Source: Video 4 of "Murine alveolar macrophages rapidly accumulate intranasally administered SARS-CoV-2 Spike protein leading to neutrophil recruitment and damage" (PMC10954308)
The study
The authors give fluorescently labelled recombinant SARS-CoV-2 Spike protein to mice and to human cells, and use imaging and flow cytometry to ask which cells take it up and how immune cells respond.

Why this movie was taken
It is an in vitro test with human neutrophils purified from blood and seeded on A549 cells (a human lung epithelial line). The A549 cells were plated 48 h before imaging and given Spike trimer (Alexa Fluor 488, 0.5 µg/ml) 24 h before the neutrophils were added. Green is Spike trimer; cyan is Hoechst, which stained the neutrophil nuclei before seeding; red is propidium iodide in the medium (1 µg/ml), which labels exposed DNA. Confocal, 40x lens, 20 µm z-projection, one frame every 10 min for 5 h; printed clock in hour:minute:second. The first part shows the whole field with boxes A and B (scale bar 30 µm); the second part shows A and B enlarged side by side (scale bars 10 µm). No Spike-free control is mentioned for this file.

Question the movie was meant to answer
What happens to neutrophils, their nuclei and their DNA over 5 h on Spike-treated A549 cells?

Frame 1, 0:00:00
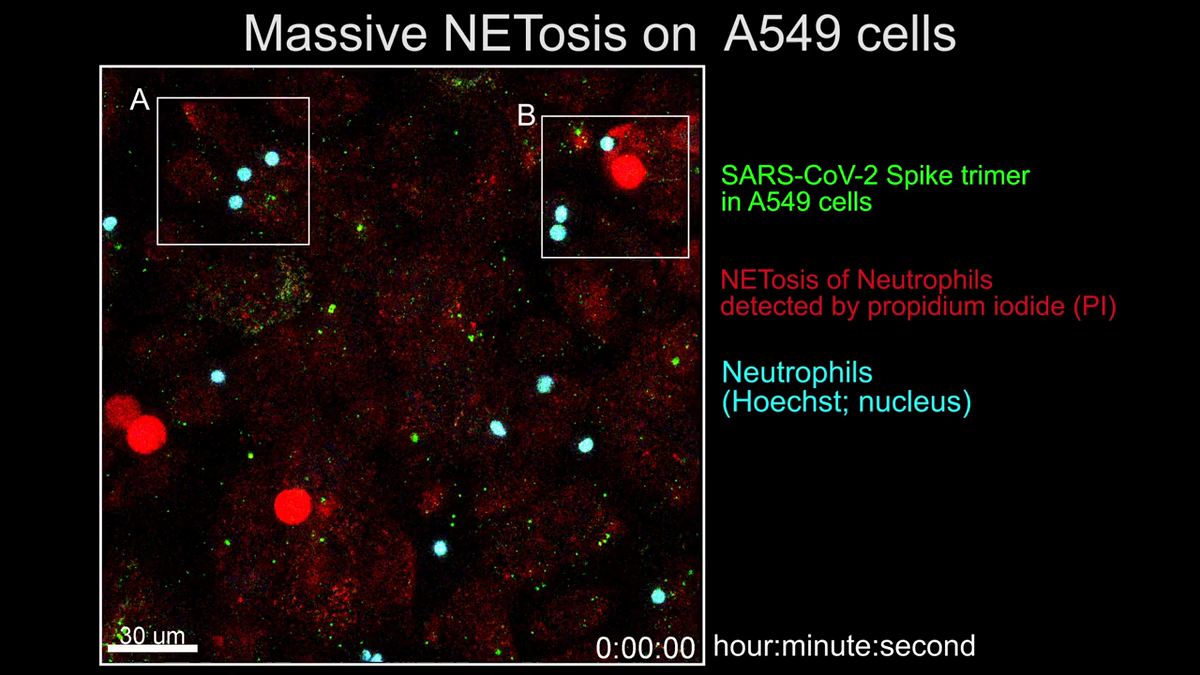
The system pairs a human lung epithelial layer with freshly isolated neutrophils, short-lived phagocytes that normally keep their DNA packed in a compact, lobed nucleus. In other work, strongly stimulated neutrophils can undergo NETosis: granule elastase and, in many settings, PAD4-driven histone citrullination loosen the chromatin, the nuclear envelope breaks, and DNA escapes through the ruptured plasma membrane as a trap. The experiment asks whether neutrophils take this path on Spike-exposed A549 cells. Intact membranes exclude propidium iodide (PI), so a Hoechst-labelled nucleus that swells, spreads and gains PI would fit NETosis, although PI entry alone would indicate any lytic death.

At the start the neutrophils look intact: about fourteen Hoechst-stained nuclei, each roughly 5 µm across, are compact and show no obvious PI. They lie scattered singly or in small groups over the epithelium. Spike persists 24 h after addition as small puncta, with one A549 cell more densely speckled; the projection cannot separate internalized from surface-bound protein. A few large, round, strongly PI-positive bodies lack Hoechst, so they are probably A549 cells that died beforehand rather than NETs. The faint PI-channel signal across the epithelium is probably background or weak cytoplasmic staining. Without a Spike-free control, later changes cannot be assigned to Spike alone.

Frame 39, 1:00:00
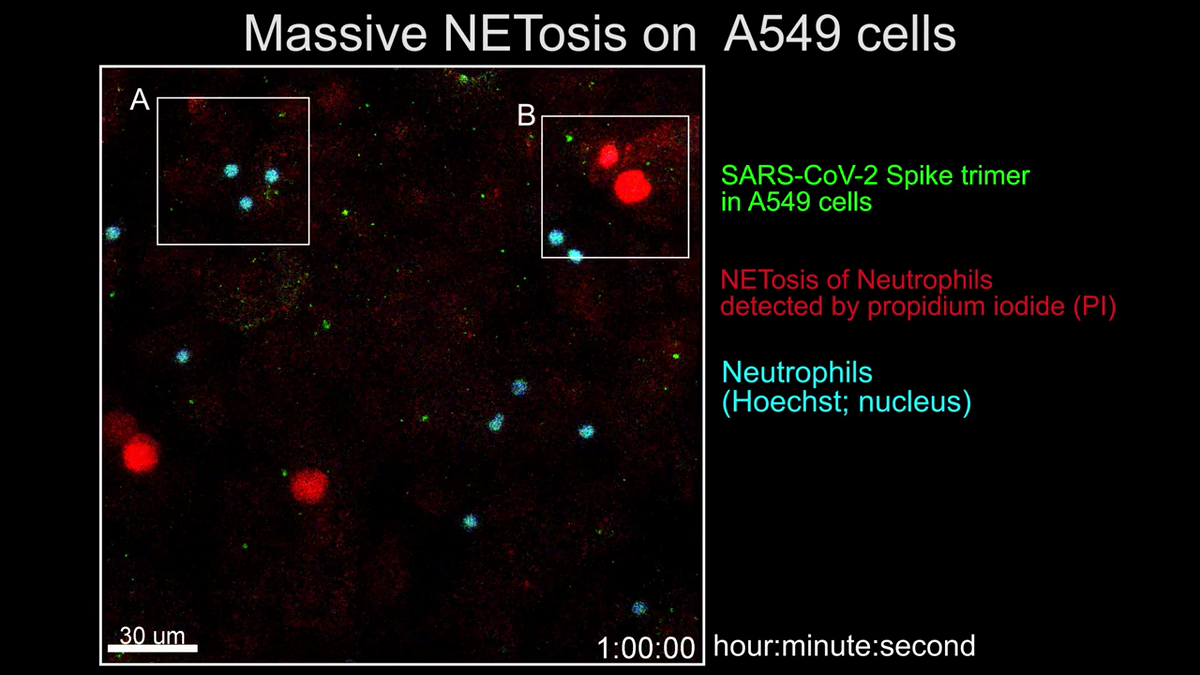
Over the first hour most neutrophils stay intact, but one appears to lose its membrane barrier. In box B, the neutrophil beside the large dead body keeps a compact, PI-negative Hoechst nucleus under 5 µm wide through 0:40; by 0:50 a bright PI-positive body about 7 µm wide, shifted some 7 µm toward the dead body, takes its place, and by 1:00 this measures about 6 by 8 µm. PI reached the DNA within about one frame interval, which suggests abrupt membrane rupture. The Hoechst signal falls to a trace there, probably because PI displaces or quenches the dye. The DNA is already about half again as wide as the nucleus was, so some chromatin has loosened, but it shows no strands, and this may be early NETosis or another lytic death.

The other neutrophils remain compact and PI-negative. Their net shifts, up to about 14 µm, follow no shared direction, and dead bodies shift too, so directed migration is not evident. The dimmer, grainier nuclei at 1:00 do not show chromatin loosening, because Spike and PI signals fade at the same time, probably from focus or illumination.

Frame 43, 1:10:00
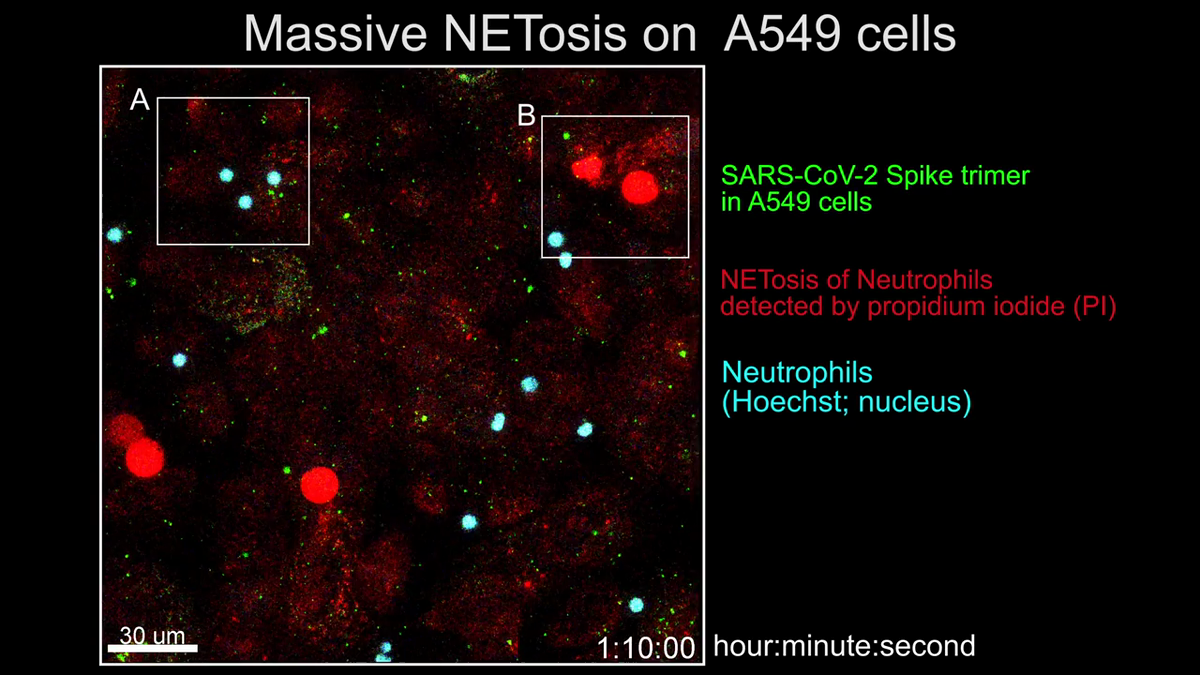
The DNA of the ruptured neutrophil in box B now seems to be spreading. Its PI-positive body widens from about 7 to 9-10 µm and becomes irregular. The whole image brightens, but the neighbouring dead body keeps its size and round outline, so brightness alone does not explain the change. A dimmer fringe beside the DNA lies where faint PI patches were already present, so it may be epithelial staining rather than spreading DNA. Loosened chromatin pushing out through the broken membrane fits early NETosis, although swelling of a lysed nucleus could look similar, and no strands are visible. In other work, chromatin fills the neutrophil before its membrane ruptures (PMC6138659); here PI entered before most of the expansion. The body also shifts about 8 µm, probably passively, as a ruptured cell should not crawl.

The other neutrophils keep compact, PI-negative nuclei, some visibly lobed. Their sharp return supports the reading that the dimming at 1:00 was optical, and the stronger Spike and epithelial PI signals probably reflect the same recovery rather than new uptake or death.

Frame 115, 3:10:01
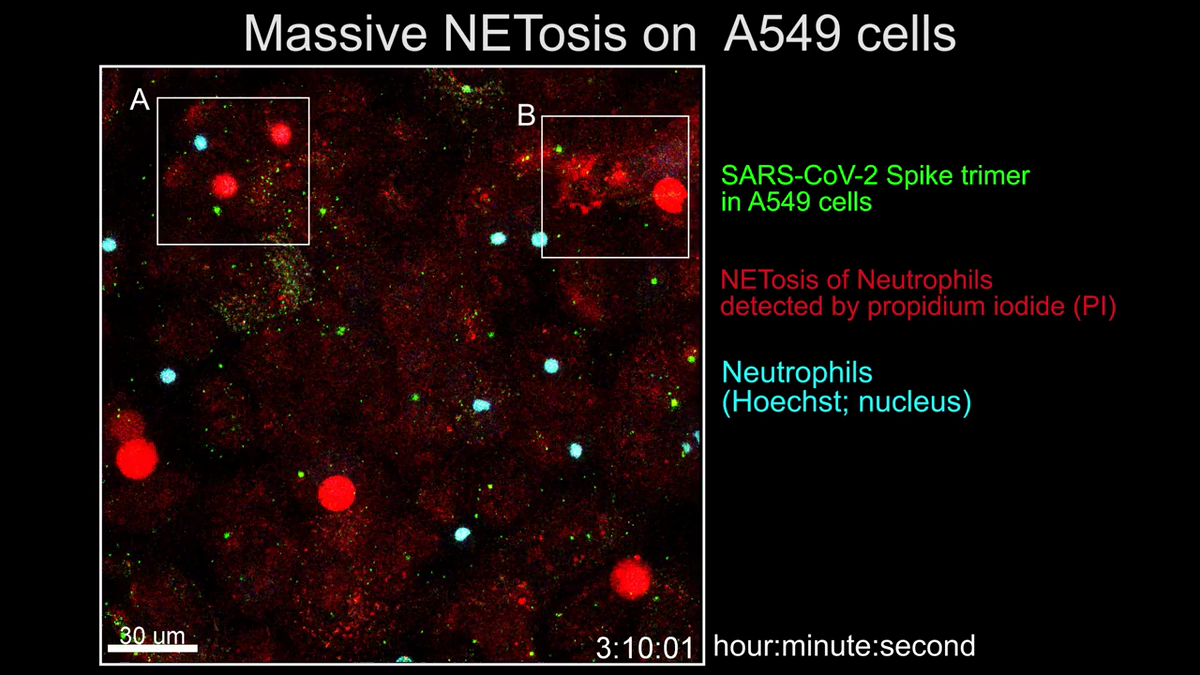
The neutrophil in box B completes the sequence that most resembles NETosis. Its PI-positive DNA balloons to roughly 15 µm by 1:30, turns diffuse by 1:50, then opens into strands and loops that remain as a clumpy mesh about 25 µm across. Spreading well beyond a cell's width argues against simple nuclear swelling and supports extracellular release of loosened chromatin.

Three more neutrophils become PI-positive at different times: one near the lower right by 1:30, then two in box A by 2:30 and 3:10. The first two pass through a compact stage about 5 µm wide that carries both dyes, so membrane leakage seems to precede chromatin expansion. In the lower-right cell a dim, round PI halo 11-13 µm wide surrounds this core by 1:50 and fills almost evenly by 3:10. Chromatin is probably spreading inside a persisting cell outline, although PI on cytoplasmic RNA could give the first halo. The lower box A cell rounds up near 8 µm. Without strands, these could be early NETosis or other lytic death.

The 13 µm body resembles the original large PI-positive bodies, so my assignment of those to A549 cells is now doubtful; they may be swollen neutrophils. About ten neutrophils still keep compact, PI-negative nuclei, so the response is asynchronous.

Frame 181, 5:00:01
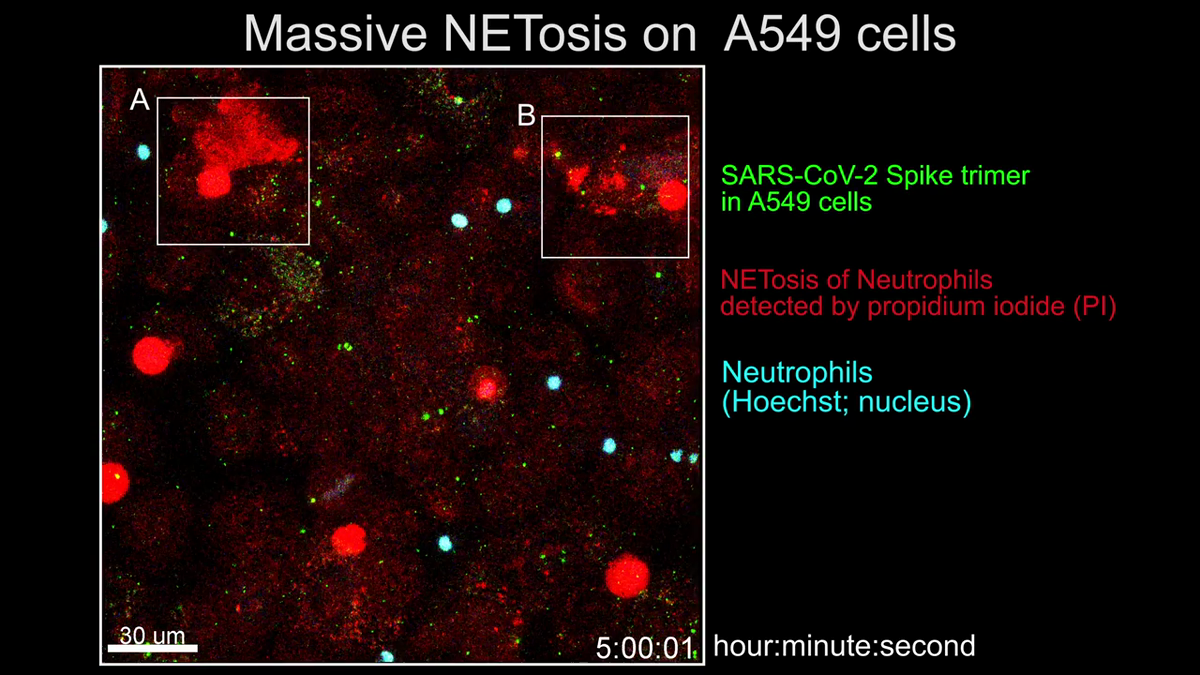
The upper ruptured neutrophil in box A now releases its DNA beyond the size of a cell. Its round PI-positive body swells from about 8 to 11.5 µm by 4:00, 16 µm by 4:20 and over 20 µm by 4:40, then breaks into an irregular cloud over 30 µm wide by 5:00. Slow swelling followed by abrupt spreading probably reflects decondensing chromatin that finally escapes confinement; this supports NETosis and shows that a round stage can precede release. Its lower neighbour stays round.

Two more neutrophils become PI-positive, at left by 3:30 and centrally by 4:00, both first carrying both dyes. In the left cell a PI halo about 10 µm wide surrounds the compact nucleus by 3:40 and fills to an even, round body of about 13 µm, much as the lower-right cell did. The central nucleus dims by about a fifth and stretches to about 8 by 5 µm before PI enters, but it is compact again, near 5 µm, once PI-positive, so lobes moving apart explain this as well as chromatin loosening. About ten nuclei in the field remain compact and PI-negative, and extensive release stays limited to two cells.

In the epithelium, a faint Hoechst-stained A549 nucleus condenses into a bar by 4:20 that persists to 5:00, probably a metaphase plate seen with carried-over dye, suggesting that this epithelial cell is alive.

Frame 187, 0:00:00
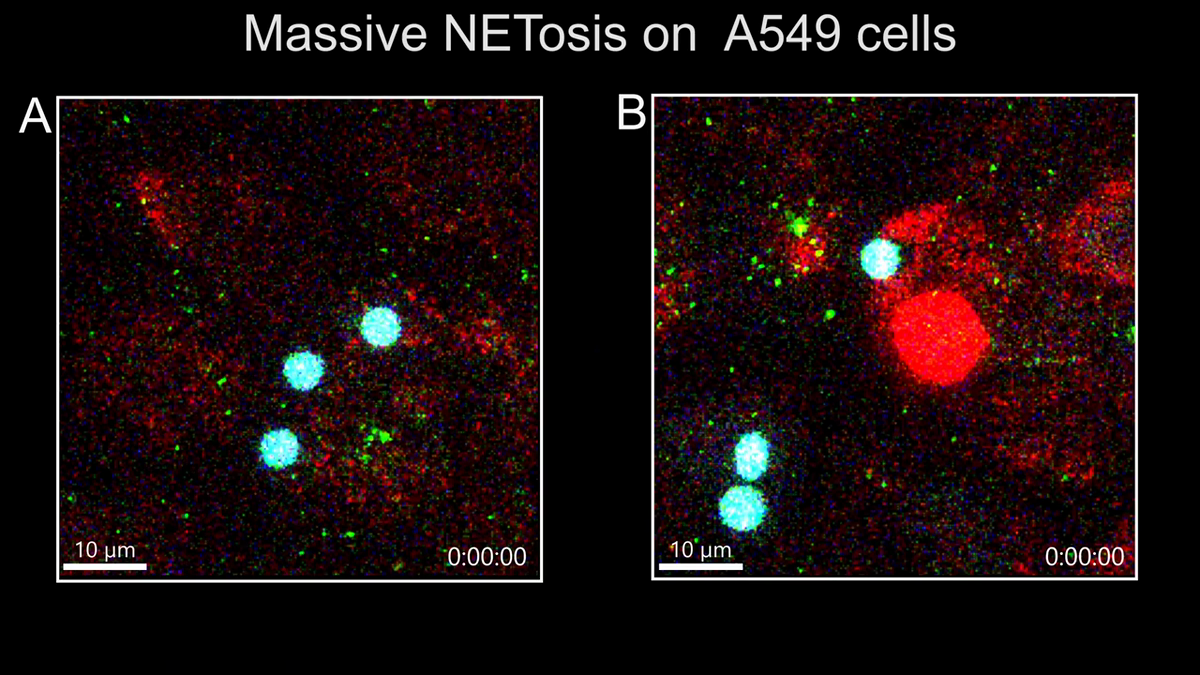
The replay returns to the starting state, so the return of intact nuclei is not recovery: boxes A and B each show three neutrophils whose DNA is still packed and shielded from PI. Their Hoechst-stained nuclei are smooth, roughly 4-6 µm across and PI-negative, which suggests that the later swelling and DNA release began from intact cells. The lobes are not resolved here.

In box B, the neutrophil that will rupture lies beside a uniform, Hoechst-free PI body 10-12 µm wide. This body matches the round stage that other neutrophils reached after PI displaced Hoechst, which strengthens the possibility that it is a neutrophil that died before imaging. Material from it might stimulate its neighbour, but one such pair cannot show that.

Spike puncta lie on or in the epithelium, some within about 10 µm of neutrophils, and none clearly overlaps a nucleus. The neutrophil cytoplasm is unstained, so Spike uptake or contact before rupture cannot be judged.

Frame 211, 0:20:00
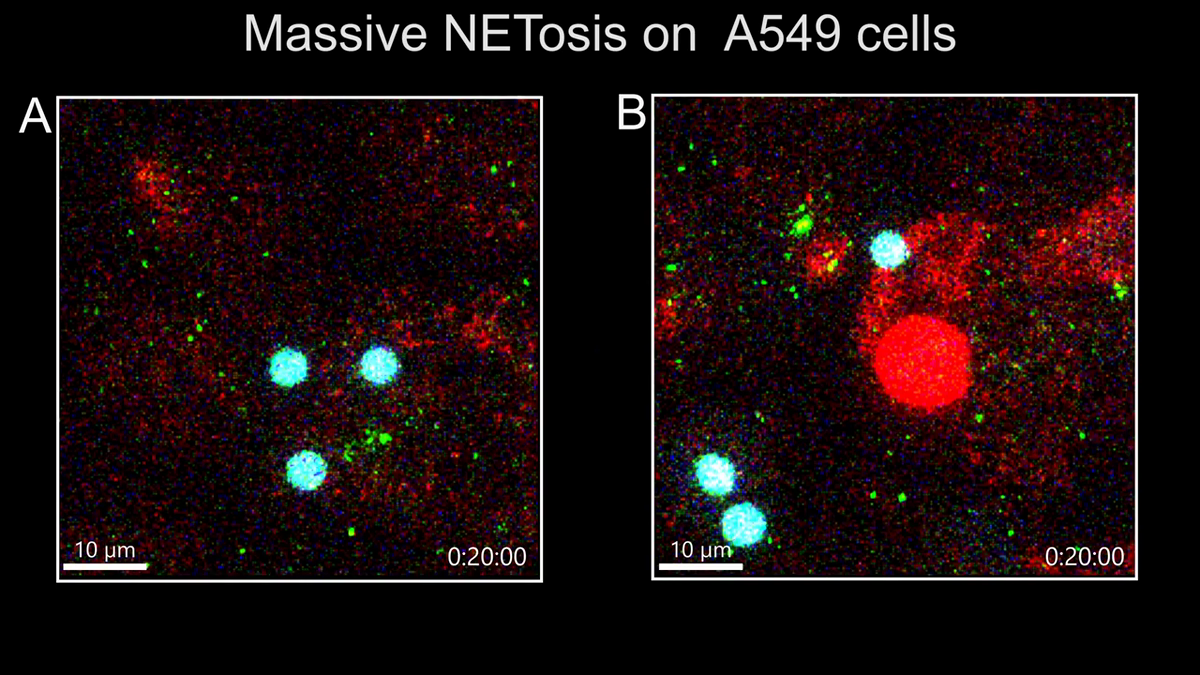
The neutrophils in both boxes stay in a quiet phase before any membrane failure: all six keep compact, PI-negative nuclei about 4-6 µm across, including the box B cell that will rupture near 0:50. Signalling toward death may already be under way, but neither dye would report it before chromatin loosens or the membrane leaks.

The neutrophils shift over an epithelium that barely moves. The larger Spike clusters hold their places, ruling out stage drift, while the three nuclei in box A move about 2-5 µm in different directions. The pair in box B moves away by 0:10, then partly returns and turns, still paired. Active crawling is possible, but the dead PI-positive body slides about 4 µm without changing size, so loose attachment could explain much of this. Two box A neutrophils end nearer the Spike cluster and one farther away, so attraction to Spike is not evident.

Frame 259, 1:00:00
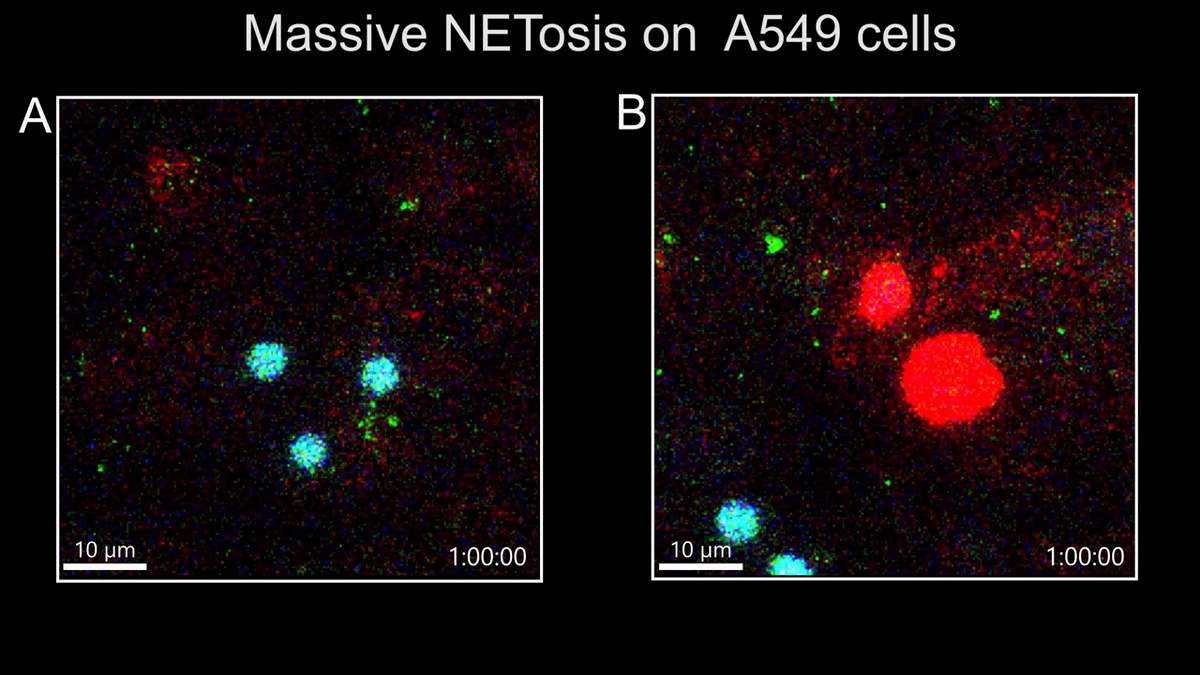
The box B neutrophil loses its membrane barrier in one abrupt step: its nucleus stays compact, just under 5 µm across and PI-negative through 0:40, but by 0:50 a PI-positive body about 7 µm wide replaces it, roughly 6 µm closer to the dead body. By 1:00 its DNA is elongated, about 6 by 8 µm. PI entry and the first chromatin expansion thus fall within the same 10 min, and their order is unresolved. The DNA's paler centre at 0:50 also suggests that some Hoechst lingers briefly as PI takes over. Early NETosis remains possible, but lytic swelling would look similar before strands appear.

The other neutrophils keep compact, PI-negative nuclei. One of the box B pair leaves the enlarged area around 0:40, but the whole-field sequence shows it intact and PI-negative just outside, and a nucleus reappears at the edge by 1:00, so its absence reflects movement rather than death. The three in box A shift only slightly near the Spike cluster, so proximity to Spike alone does not trigger rupture within this hour.

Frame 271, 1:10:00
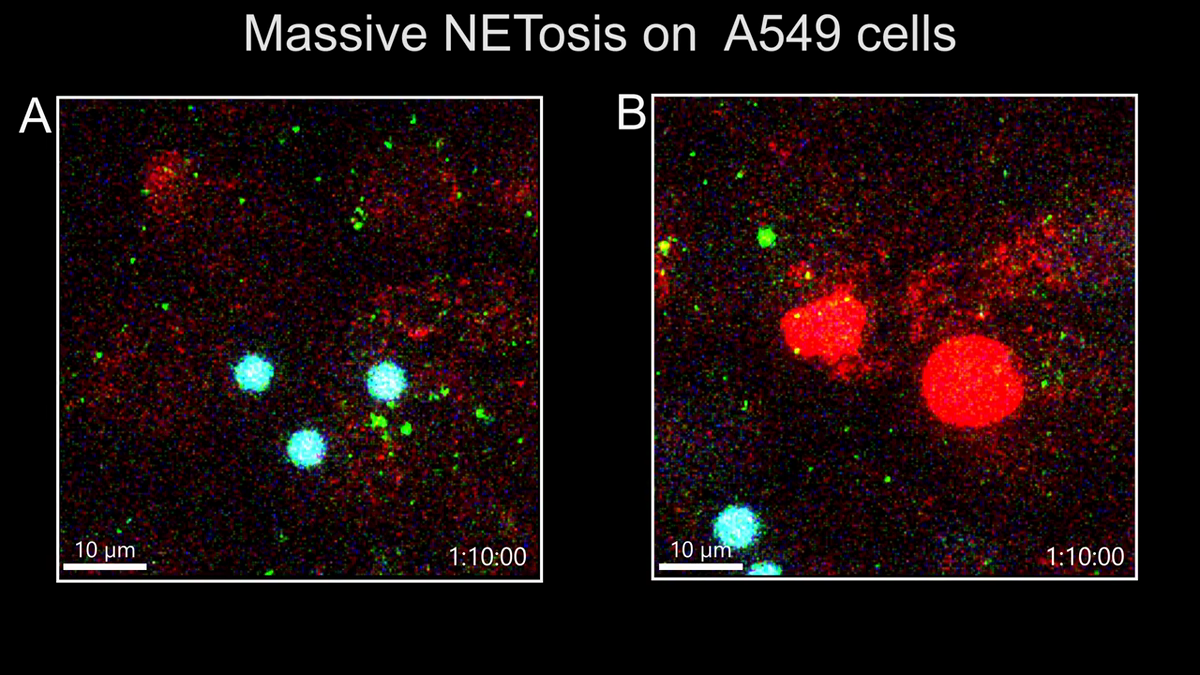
The ruptured box B neutrophil keeps loosening its chromatin. Its PI-positive DNA grows in 10 min from about 6 by 8 to 10 by 9 µm, almost doubling its projected area, and becomes angular. The neighbouring dead body stays near 12 by 11 µm, so brighter signal alone does not explain this. Unfolding chromatin, or water entering the lysed nucleus, would both enlarge the DNA mass. NETosis remains plausible, but no strands have formed yet. The dim fringe beside the DNA may be epithelial, since a faint PI patch already lay there at 1:00.

The DNA mass shifts about 8 µm away from the dead body, while the nearby Spike cluster moves only about 1 µm, so it is probably loosely attached and carried passively. Spike puncta now overlap its edge, though the projection cannot tell binding from Spike beneath it. The other neutrophils keep compact, PI-negative nuclei, including those near Spike in box A.

